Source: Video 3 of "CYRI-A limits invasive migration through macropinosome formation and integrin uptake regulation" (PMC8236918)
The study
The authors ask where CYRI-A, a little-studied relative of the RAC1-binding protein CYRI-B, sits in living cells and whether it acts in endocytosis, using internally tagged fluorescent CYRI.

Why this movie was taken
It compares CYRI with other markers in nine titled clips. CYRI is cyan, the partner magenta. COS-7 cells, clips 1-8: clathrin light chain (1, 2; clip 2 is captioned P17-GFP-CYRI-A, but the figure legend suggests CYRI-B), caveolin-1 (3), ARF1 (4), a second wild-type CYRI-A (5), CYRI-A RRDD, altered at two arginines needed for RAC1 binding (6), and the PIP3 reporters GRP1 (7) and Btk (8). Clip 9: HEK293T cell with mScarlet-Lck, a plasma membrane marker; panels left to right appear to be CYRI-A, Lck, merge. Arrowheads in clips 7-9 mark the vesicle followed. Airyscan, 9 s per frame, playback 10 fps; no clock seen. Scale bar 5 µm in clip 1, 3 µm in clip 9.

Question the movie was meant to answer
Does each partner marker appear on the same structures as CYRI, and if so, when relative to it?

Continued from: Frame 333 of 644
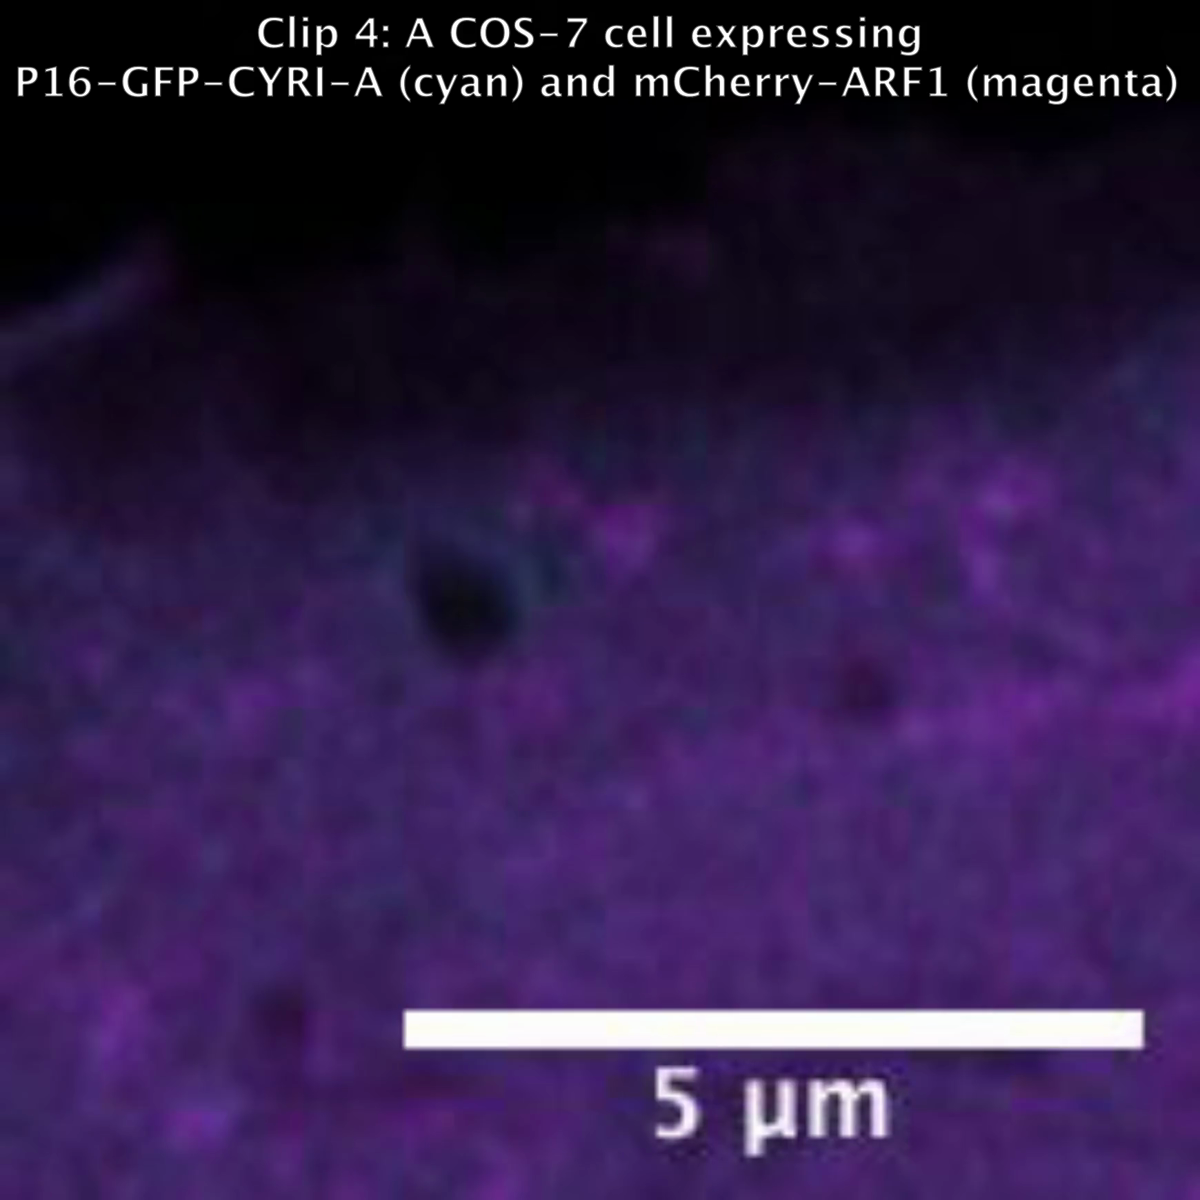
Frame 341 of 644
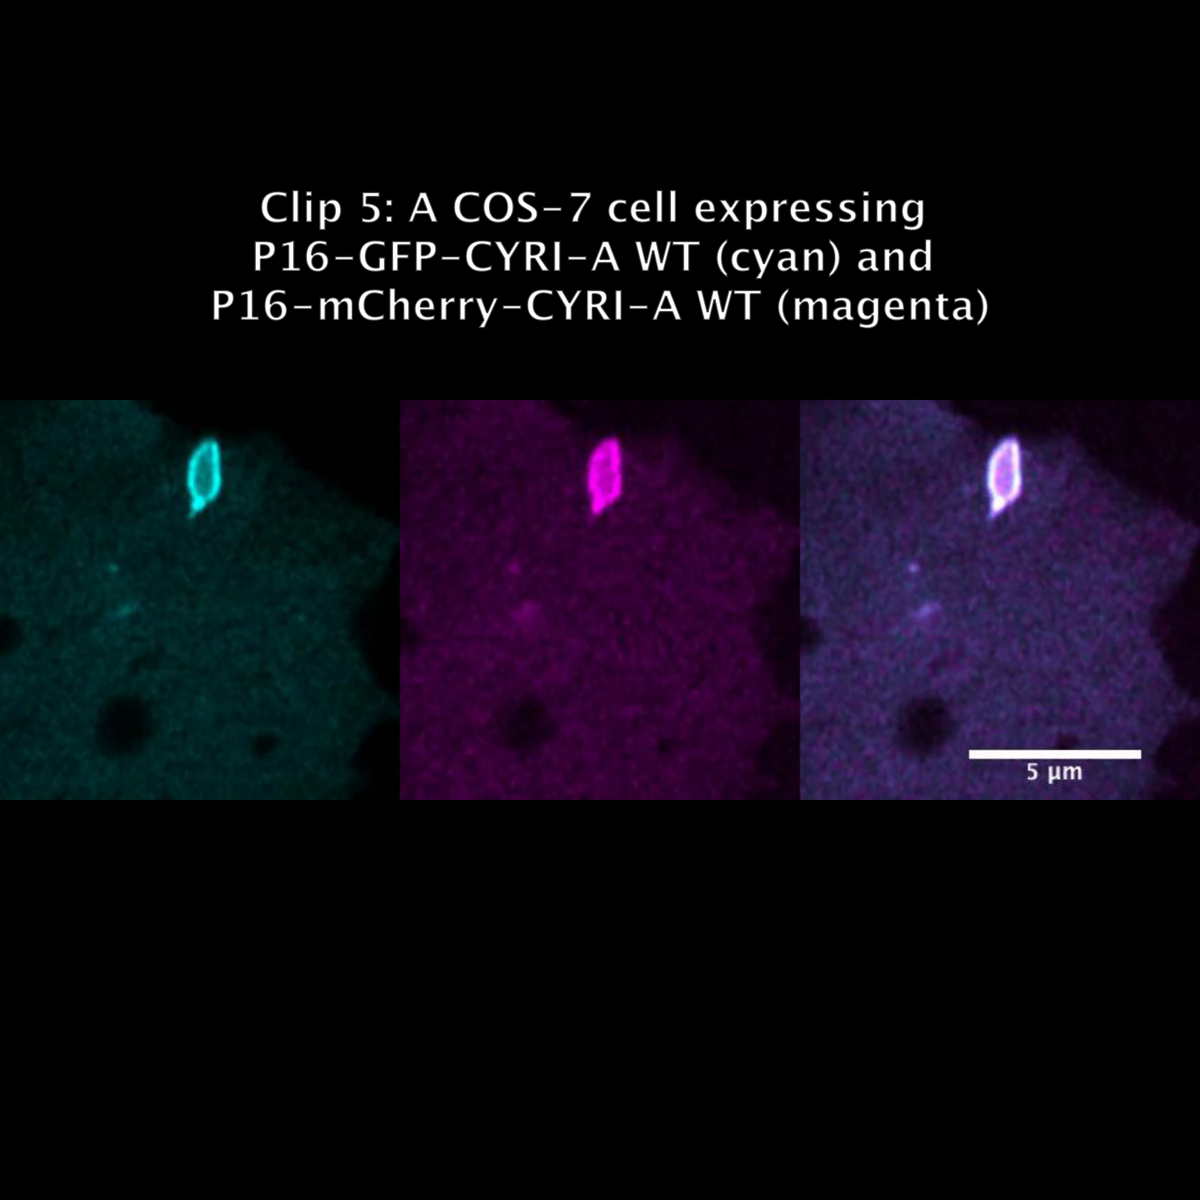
In this fifth COS-7 cell, both copies of wild-type CYRI-A load onto the same compartment, so this clip serves as a positive control for the comparisons. GFP- and mCherry-CYRI-A share the outline of an elongated vesicle about 2.3 by 1 µm just inside the cell margin, with a short pointed tail directed into the cell. It is probably a young macropinosome, perhaps starting to form a tubule. Two faint specks deeper in also carry both copies, whereas a round void about 1.7 µm wide has no rim in either, so the selectivity does not depend on the fluorescent tag.

The mCherry copy looks less hollow than the GFP copy, more likely from blur or strong display contrast than from CYRI-A inside the lumen.

Such clear overlap shows that an mCherry-tagged partner on these membranes can be detected, which makes ARF1's missing rim more convincing. It also sets the reference for the RAC1-binding mutant. A single view cannot yet show whether both copies arrive and leave together.

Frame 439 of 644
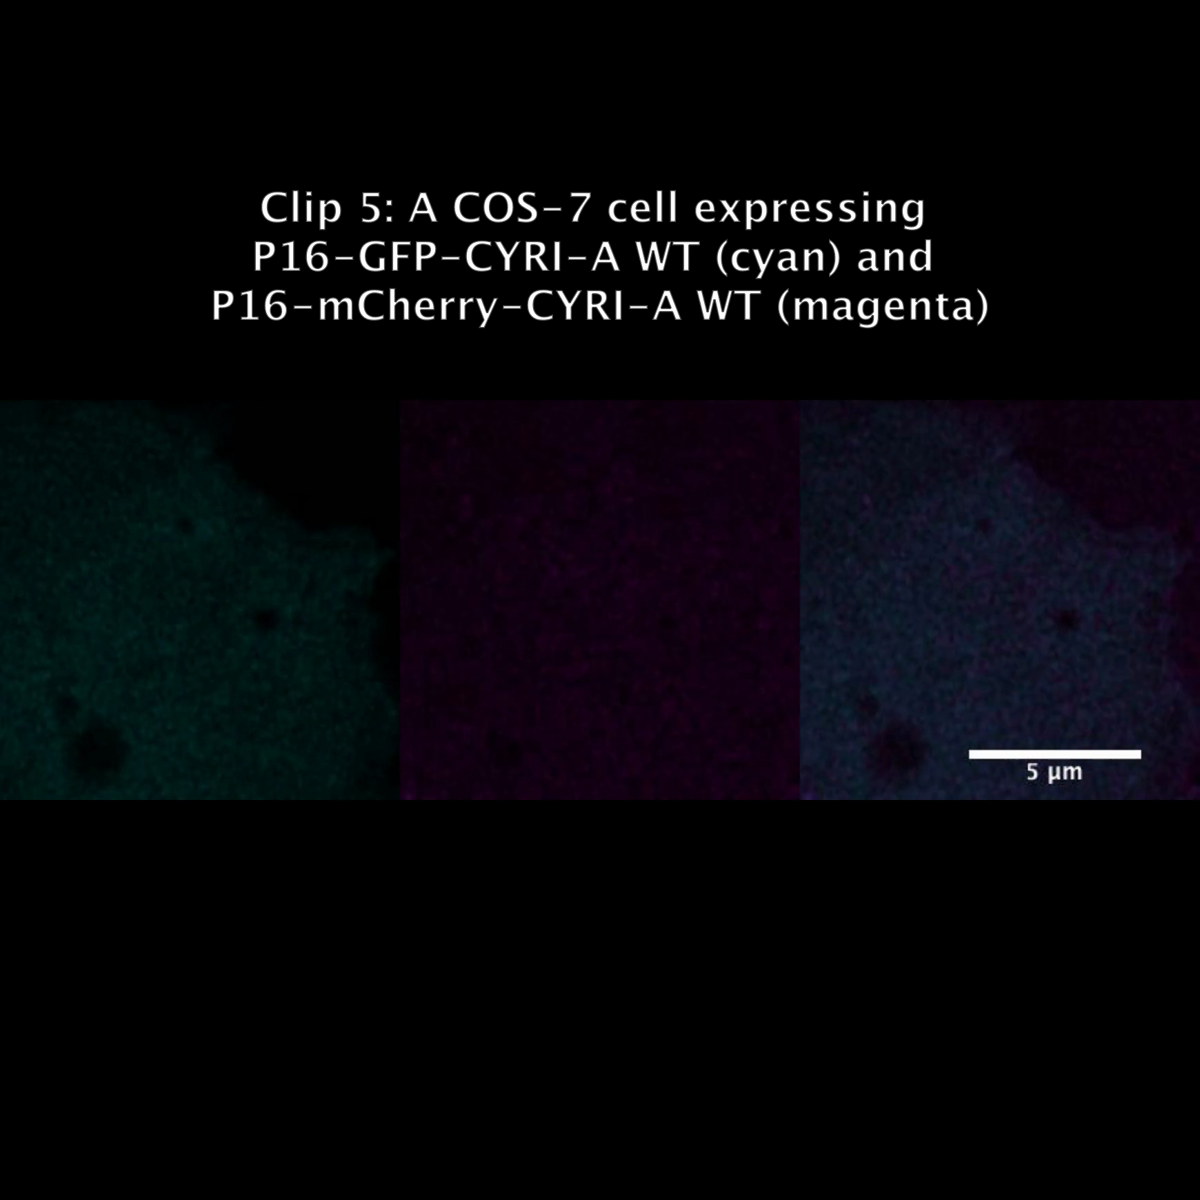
CYRI-A coats several compartments in turn and leaves them, with the two tagged copies behaving alike. The first elongated vesicle turns, rounds up into a ring about 1 µm wide and sends a curved extension toward the margin. It carries both copies for at least 2.4 minutes and has lost both 18 s later. Its void then stays at the same place for minutes, so release explains the loss better than focus drift, and a neighbouring coated ring behaves in the same way. Deeper in, another ring carries both copies in only one sampled view, so its coat is very brief or it passes through the plane.

At about 8.4 minutes another compartment, about 1.2 by 0.5 µm, gains both copies at almost the same marginal site as the first, which may be a repeated uptake spot. It keeps them for about 2.4 minutes and both have dispersed by 11 minutes. No delay between the copies appears at 18 s intervals, supporting shared recruitment and release. The weaker mCherry rim at this second event probably reflects bleaching, since its diffuse pool falls by about two thirds while the GFP pool loses less. The large void deeper in the cell stays unlabelled throughout.

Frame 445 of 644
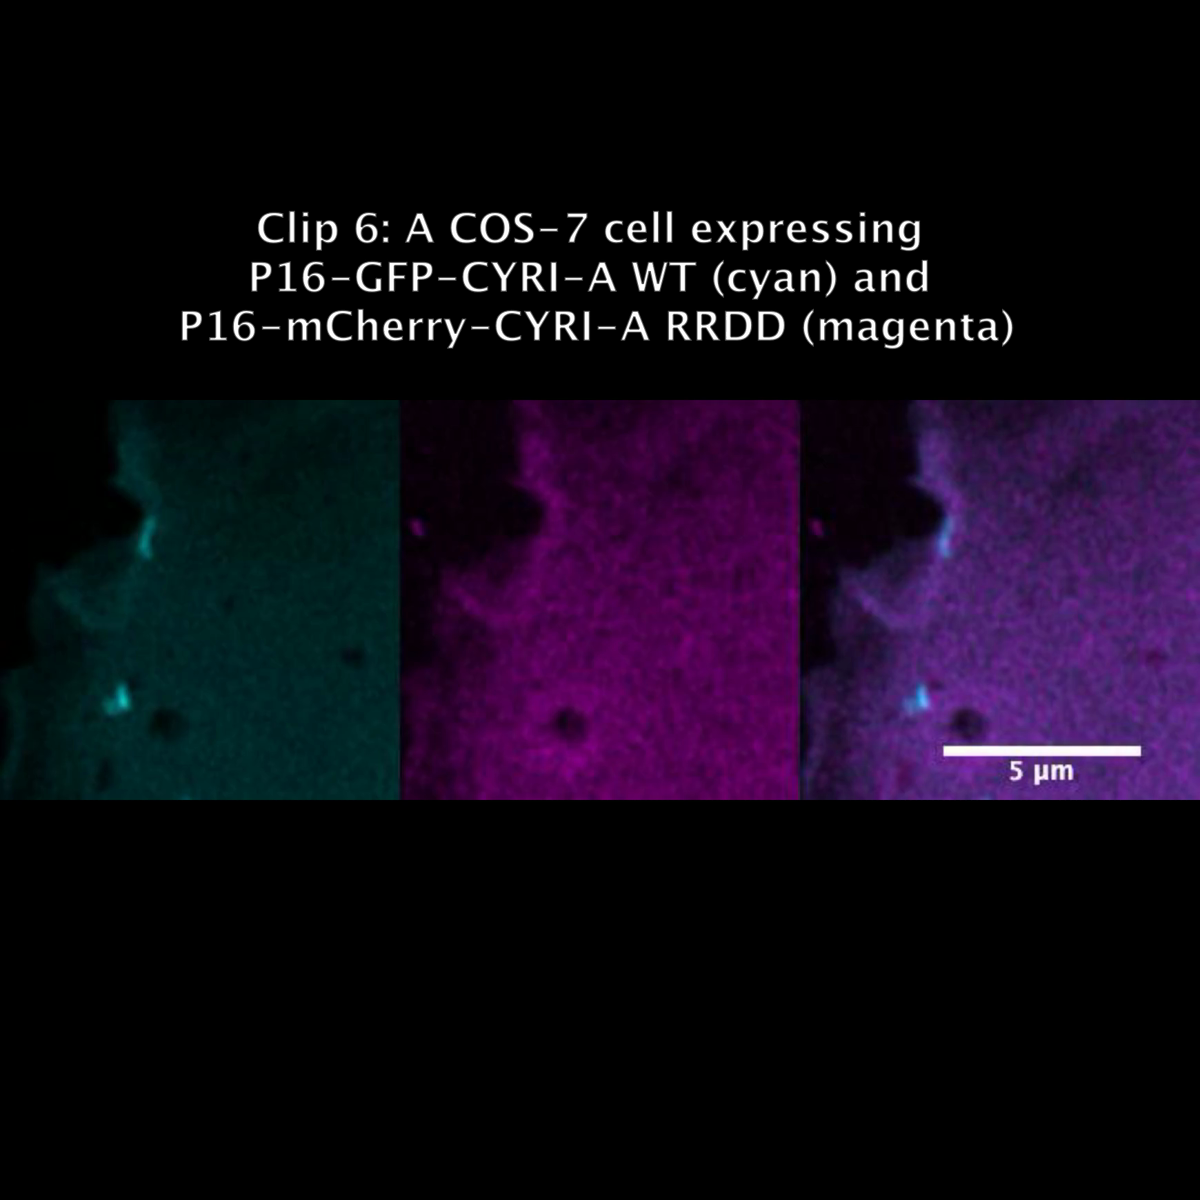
In this fifth clip's successor, a new COS-7 cell, wild-type CYRI-A concentrates on membranes while the RAC1-binding mutant beside it stays in the cytosol. Wild-type CYRI-A lines a strip about 1.1 µm long along a concave part of the cell edge, where a surface infolding or the wall of a forming cup is possible. It also marks a small two-pronged cluster, about 0.7 µm across, farther along and just inside the margin, perhaps tubules or a collapsed vesicle. RRDD is not enriched at either site. Because mCherry-tagged wild-type CYRI-A did show such enrichment in clip 5, the tag alone is unlikely to explain this, which suggests that recruitment needs RAC1 binding, though RRDD's bright cytosolic pool could hide weak recruitment.

Both proteins brighten along a curved ridge, probably a ruffle, more likely because the cytoplasm is thicker there than because both bind its membrane. A void about 1 µm wide near the cluster carries neither. Later frames must show whether RRDD arrives late.

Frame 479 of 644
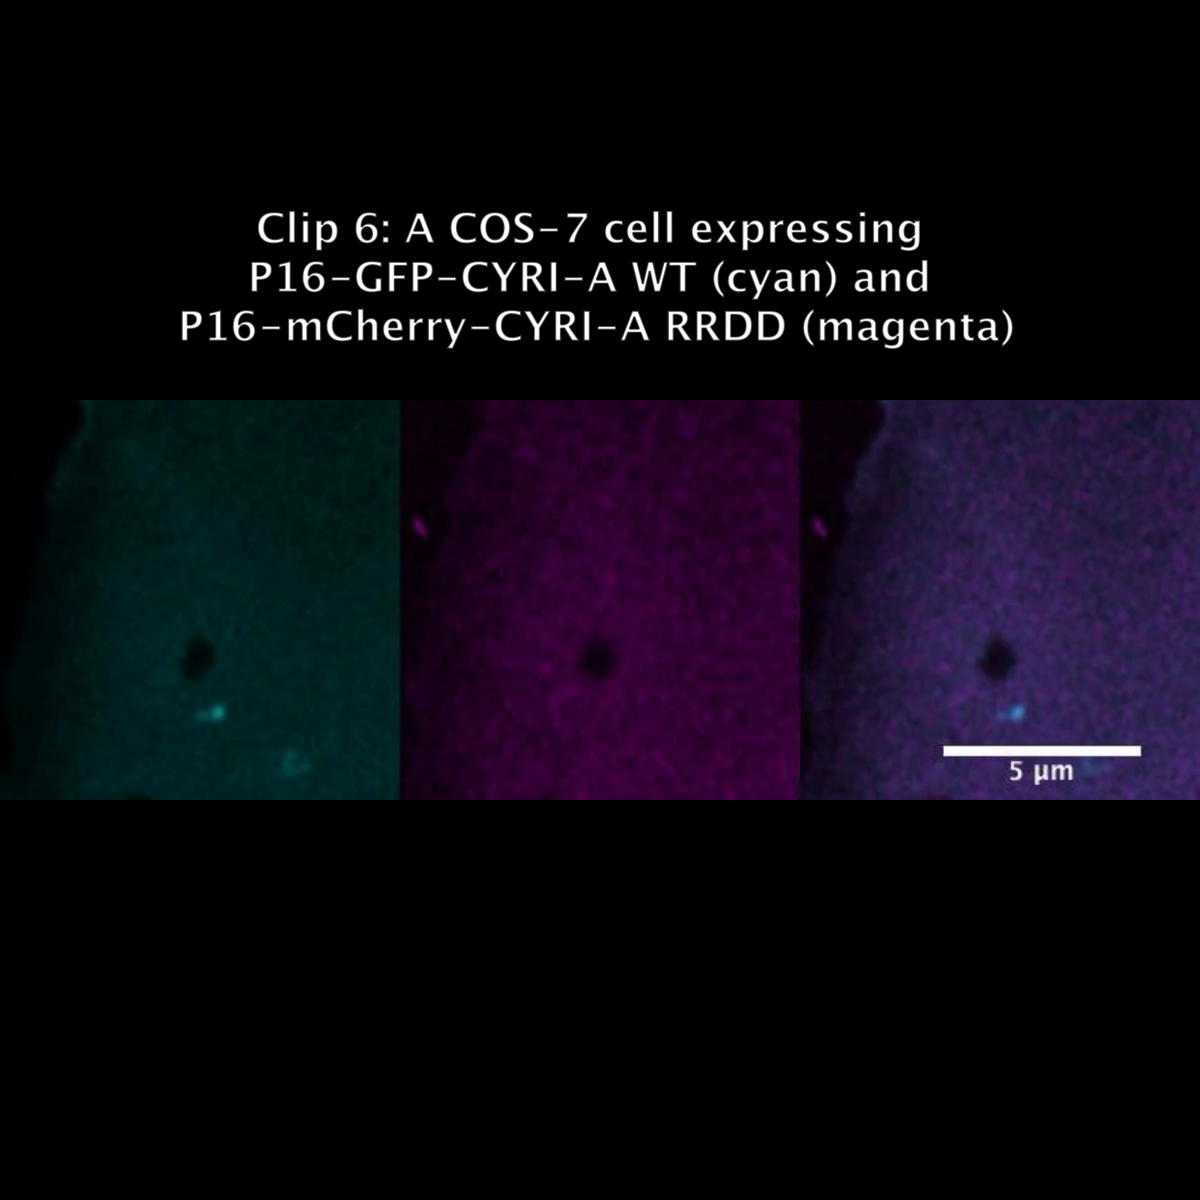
The cell appears to turn its concave edge into a macropinosome, which then gains wild-type CYRI-A but never the RAC1-binding mutant. By about 36–54 s cytoplasm encloses a void where the edge had curved inward, with only a wild-type patch beside it and a weak rim. Within the next 18 s a strong wild-type coat surrounds the void, about 1.5 µm wide, with a smaller ring attached. It peaks near 108 s at more than four times the cytosol. As in clip 4, most recruitment therefore follows apparent enclosure, although the early strip may have lined the forming cup and one plane cannot prove sealing.

The coat then dims, and a curled tubule extends from the opposite side at about 144 s. By about 200 s the rim is gone. The void remains in view, little changed in size at first and slightly smaller later, so CYRI-A has left its membrane. A hooked tubule near the margin and small patches near the void gain CYRI-A later.

RRDD stays at cytosolic level around the void throughout, even at peak wild-type loading, so a masked weak signal is less likely. Recruitment probably requires active RAC1 on the vesicle, though RAC1 itself is unlabelled.

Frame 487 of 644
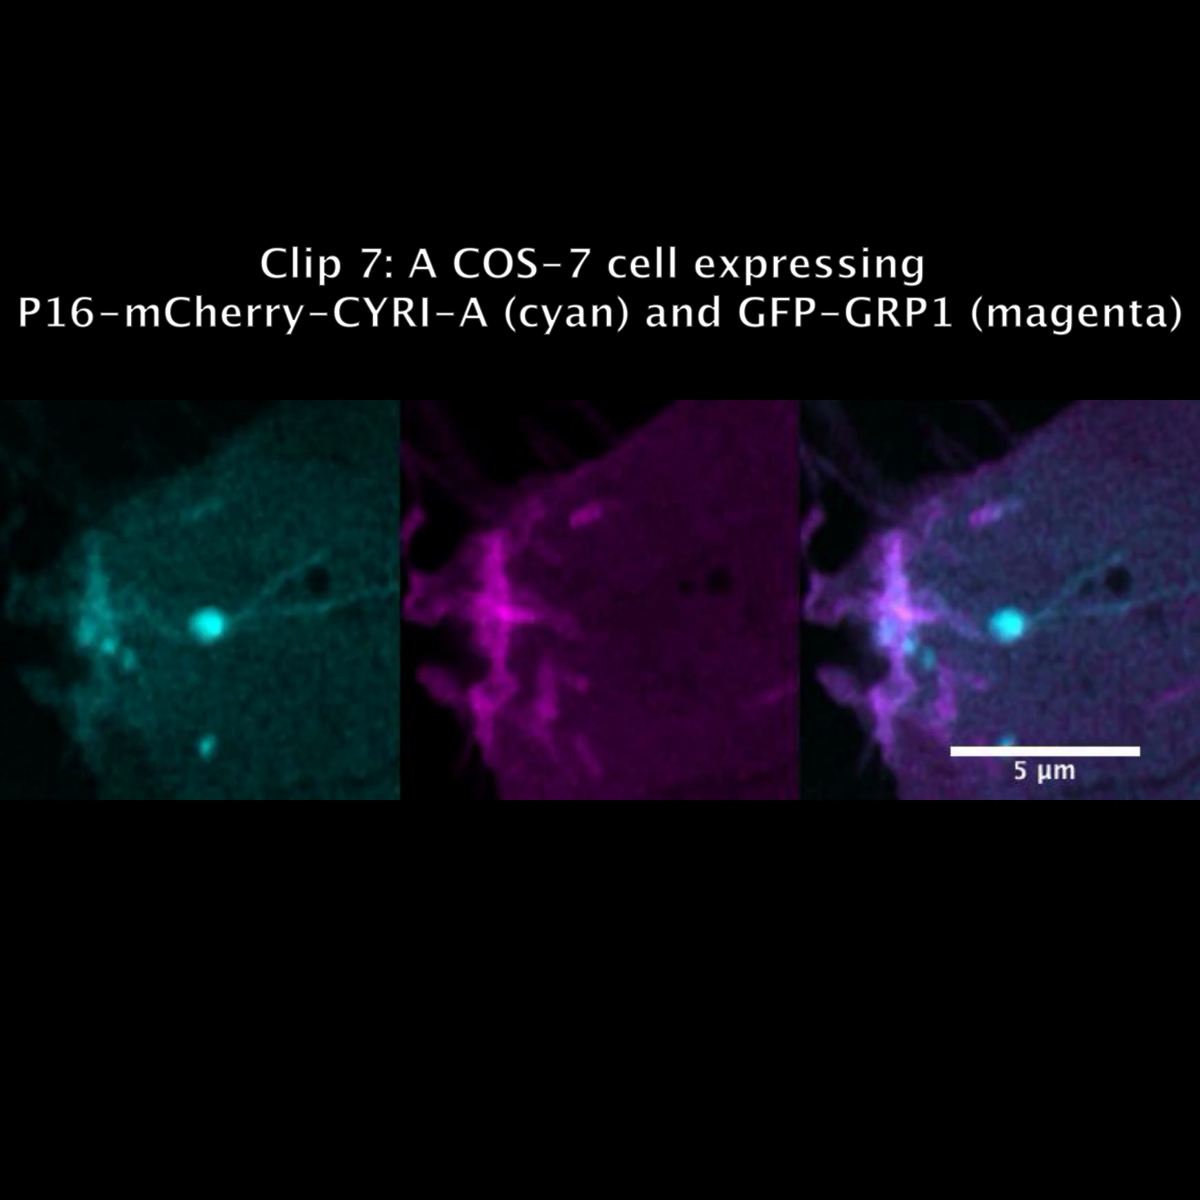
In this seventh COS-7 cell, CYRI-A and PIP3 mostly occupy different zones of what may be one uptake pathway. GRP1, reporting PIP3, concentrates on the folded, ruffling margin, where PI3-kinase is probably active. CYRI-A is strongest farther in, on a round body about 0.9 µm wide that shows no GRP1 enrichment. Two thin CYRI-A tubules, about 3.5 and 5 µm long, run inward from it. The body looks filled rather than rimmed, so it may be a shrunken macropinosome or one blurred by strong contrast.

The zones do meet: CYRI-A overlaps GRP1 weakly along the ruffles, though piled-up membrane and cytoplasm could explain that, and on a short body nearby. A GRP1-rich strand also points from the margin toward the bright CYRI-A body. This layout would fit PIP3 marking early cups and CYRI-A loading as PIP3 declines, but one view cannot give the order. The two voids deeper in carry neither marker.

